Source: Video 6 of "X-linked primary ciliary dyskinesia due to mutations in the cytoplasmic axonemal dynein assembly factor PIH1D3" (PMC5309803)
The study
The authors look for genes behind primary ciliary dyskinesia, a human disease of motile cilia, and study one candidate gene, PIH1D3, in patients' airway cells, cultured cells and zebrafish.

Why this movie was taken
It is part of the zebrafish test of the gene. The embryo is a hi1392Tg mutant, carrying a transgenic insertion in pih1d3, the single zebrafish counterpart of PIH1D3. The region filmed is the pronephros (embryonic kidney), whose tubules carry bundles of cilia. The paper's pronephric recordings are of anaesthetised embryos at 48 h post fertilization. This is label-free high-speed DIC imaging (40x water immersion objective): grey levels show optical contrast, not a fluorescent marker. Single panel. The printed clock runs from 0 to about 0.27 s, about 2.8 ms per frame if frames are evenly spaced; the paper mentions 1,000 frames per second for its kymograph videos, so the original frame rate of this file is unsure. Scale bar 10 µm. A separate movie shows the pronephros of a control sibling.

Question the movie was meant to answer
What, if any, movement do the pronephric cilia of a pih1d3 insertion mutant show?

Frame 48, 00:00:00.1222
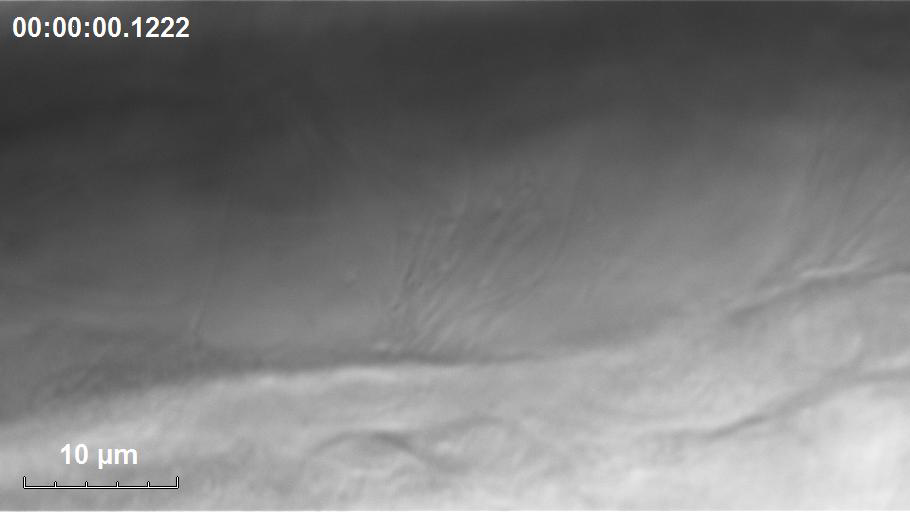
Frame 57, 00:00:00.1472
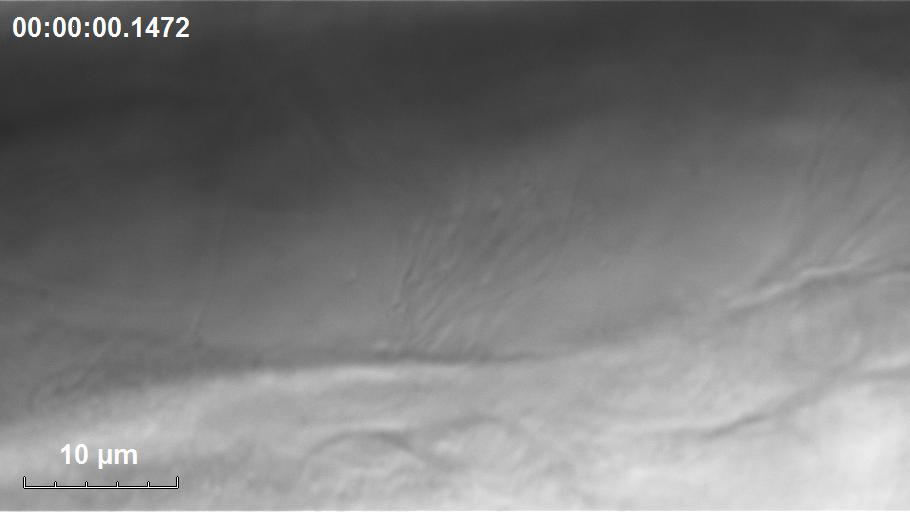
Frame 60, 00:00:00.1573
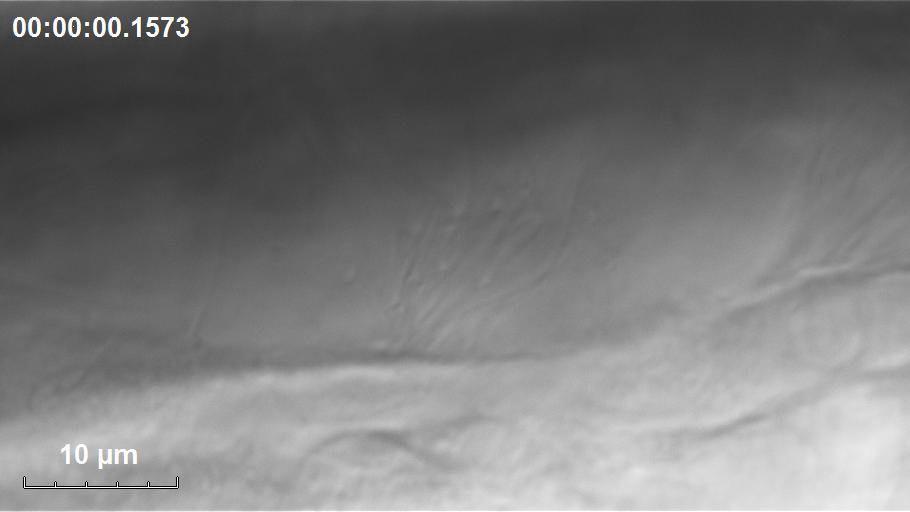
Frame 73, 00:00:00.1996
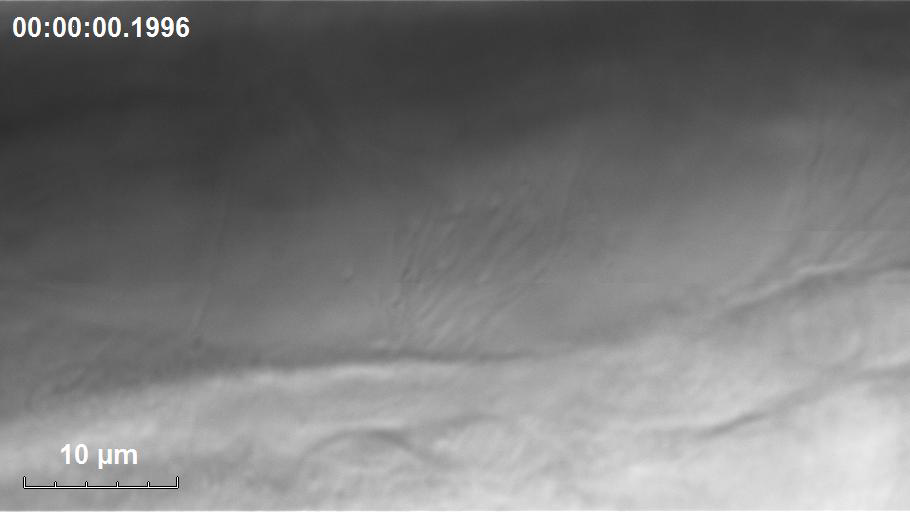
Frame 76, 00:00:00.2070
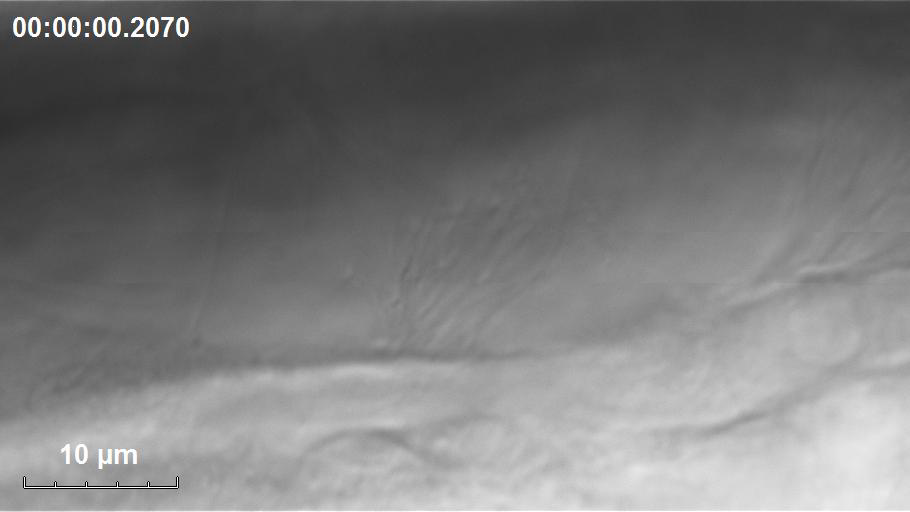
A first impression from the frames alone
One slender member of a rigid tuft tilts while its neighbours stay fixed. Seen: a steep slender filament becomes distinct at 0.1222 s, tilts by 1-2 µm by 0.1472 s, and a similar tilt returns near 0.254 s. The surrounding shafts do not follow. Inference: if the filament belongs to the same multiciliated cell, motor content varies between cilia sharing one cytoplasm. Preassembly failure would then be a threshold or lottery at the level of the single cilium, perhaps depending on when each one grew. It could instead be a single cilium from an adjacent cell lying over the tuft.

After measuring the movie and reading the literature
A few kidney cilia still beat among stiff ones
In one zebrafish embryo lacking the dynein-assembly gene pih1d3, a slender kidney cilium keeps sweeping slowly through about 1.5-2 micrometres beside stiff cilia that do not move, as the authors themselves already reported and plotted.

Whether cilia that share one cytoplasm can differ in dynein content is the bold idea here, and this movie cannot test it: the moving filament (1 of 1) was not assigned to a cell, and no dynein stain of this tuft exists. What can be tested is the motion.

Motile cilia need dynein arms built in the cytoplasm before export. Zebrafish lacking pih1d3 should fail at that step. The first reader saw one slender member of the right-hand tuft tilt while its neighbours stayed still.

The tilt is real. Once slow tissue drift (up to about 0.3 µm) is removed, the three shafts tracked in that tuft hold position to 0.15-0.31 µm. Between them a faint filament swings 1.4-2.1 µm in frames 47-57 at six heights. In a ridge test that gives random placements the same freedom, this sweep passes in 6 of 6 rows with score 1.61, and an earlier one at frame 20 passes with 1.43. Tissue, lumen and a static shaft reach at most 0.55, time reversal 0.85.

Several details need correcting. Sweeps begin near 0.047 and 0.119 s, and probably 0.21 s, suggesting an irregular 11-14 Hz beat. The third sweep passes in only 4 of 6 rows and lies among torn and dropped frames. The claimed return at 0.254 s is not matched. Nor is the filament unique: moving filaments appear by eye in at least three other places, and central-tuft shafts wobble by up to 0.54 µm. The same test finds nothing comparable in the mutant nose. In the control pronephros, bundles beat together at about 68 Hz.

The simplest reading is residual beating of an occasional cilium in an otherwise almost immotile mutant. The paper says so: 'mainly static cilia' with 'an occasional cilia showing retained reduced beating', and Fig. 4d plots one, with seven irregular beats in its nominal half second by my count. That the motion is active is inferred. An independent study of the same gene found a few motile sperm, but all 53 Kupffer's vesicle cilia were still.

The filament's base merges with the static shafts only in projection, and pronephric multiciliated cells are interspersed with monociliated ones, so a neighbour's single cilium is about as likely as a member of the tuft. I found no paper that settles this, with searches limited to titles and abstracts.

Verdict: a real observation in one tuft of one embryo, with wrong details of timing and uniqueness, already reported by the authors. Mosaic membrane labelling with high-speed imaging would decide the open question.

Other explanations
Cell of origin (these add to 100%):
a) Single cilium of a neighbouring monociliated tubule cell overlying a nearly still tuft: about 45%. Pronephric multiciliated cells are peppered among monociliated cells (PMC11545745), and other movers occur in gaps and away from the main tufts. Not separable by DIC.
b) A member of the tuft's own multiciliated cell: about 45%. Its apparent base converges with the static shafts near x 820, y 260, but only in projection.
c) A cilium of another multiciliated cell or of the far wall passing through focus: about 10%.
Cause of motion:
d) Passive displacement by flow or by a beating neighbour: about 8%. Tracked neighbours do not move with it, but contact with a beating neighbour is not excluded.
e) Focus change, drift, compression or torn frames: below 2%. Torn or dropped frames exist (about 59-81) and affect the third sweep, but frames 20-30 and 47-57 lie outside them and exceed all nulls.

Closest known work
PMC5309803 (source; passages, Fig. 4 and supplement opened): nearest. Same mutant, same organ, same behaviour stated and plotted. Left over: only the timing and amplitude of this one filament and the untested one-cell idea, neither of which is a new finding.
PMC6008050 (opened): zebrafish twister (= pih1d3) mutants; almost all sperm immotile but a few beat with decreased frequency and disturbed waveform, whereas all Kupffer's vesicle cilia (53 observed) are immotile. Same gene and a similar 'few movers' pattern in sperm; the variation there is between cells, and not in pronephros. The Kupffer's vesicle result goes the other way.
PMC11545745 (opened): review, pronephric multiciliated cells peppered among monociliated cells; supports the neighbouring-cell rival.
PMC8393663, PMC5608511, PMC3641089 (search results only, not opened): related studies, not tests of this point.

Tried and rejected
Phase-correlation registration on separate boxes to test drift. The bright left-edge shaft and the right edge of the central tuft were first taken as candidates and proved static or wobbling by at most about 0.54 µm. A polar kymograph about the base was dominated by static-shaft residuals. Automatic crest argmax jumped between features and was replaced by continuity tracking and a template with nulls; as that template was fitted to the event, a fairer ridge test was added, which upheld two sweeps and only partly the third. Box standard-deviation time courses were too crude to time beats, and the dark-tip threshold on the left mover found nothing, so no frequency is claimed for it. Searches found no paper assigning motile and immotile cilia to one pronephric cell; they match titles and abstracts only.

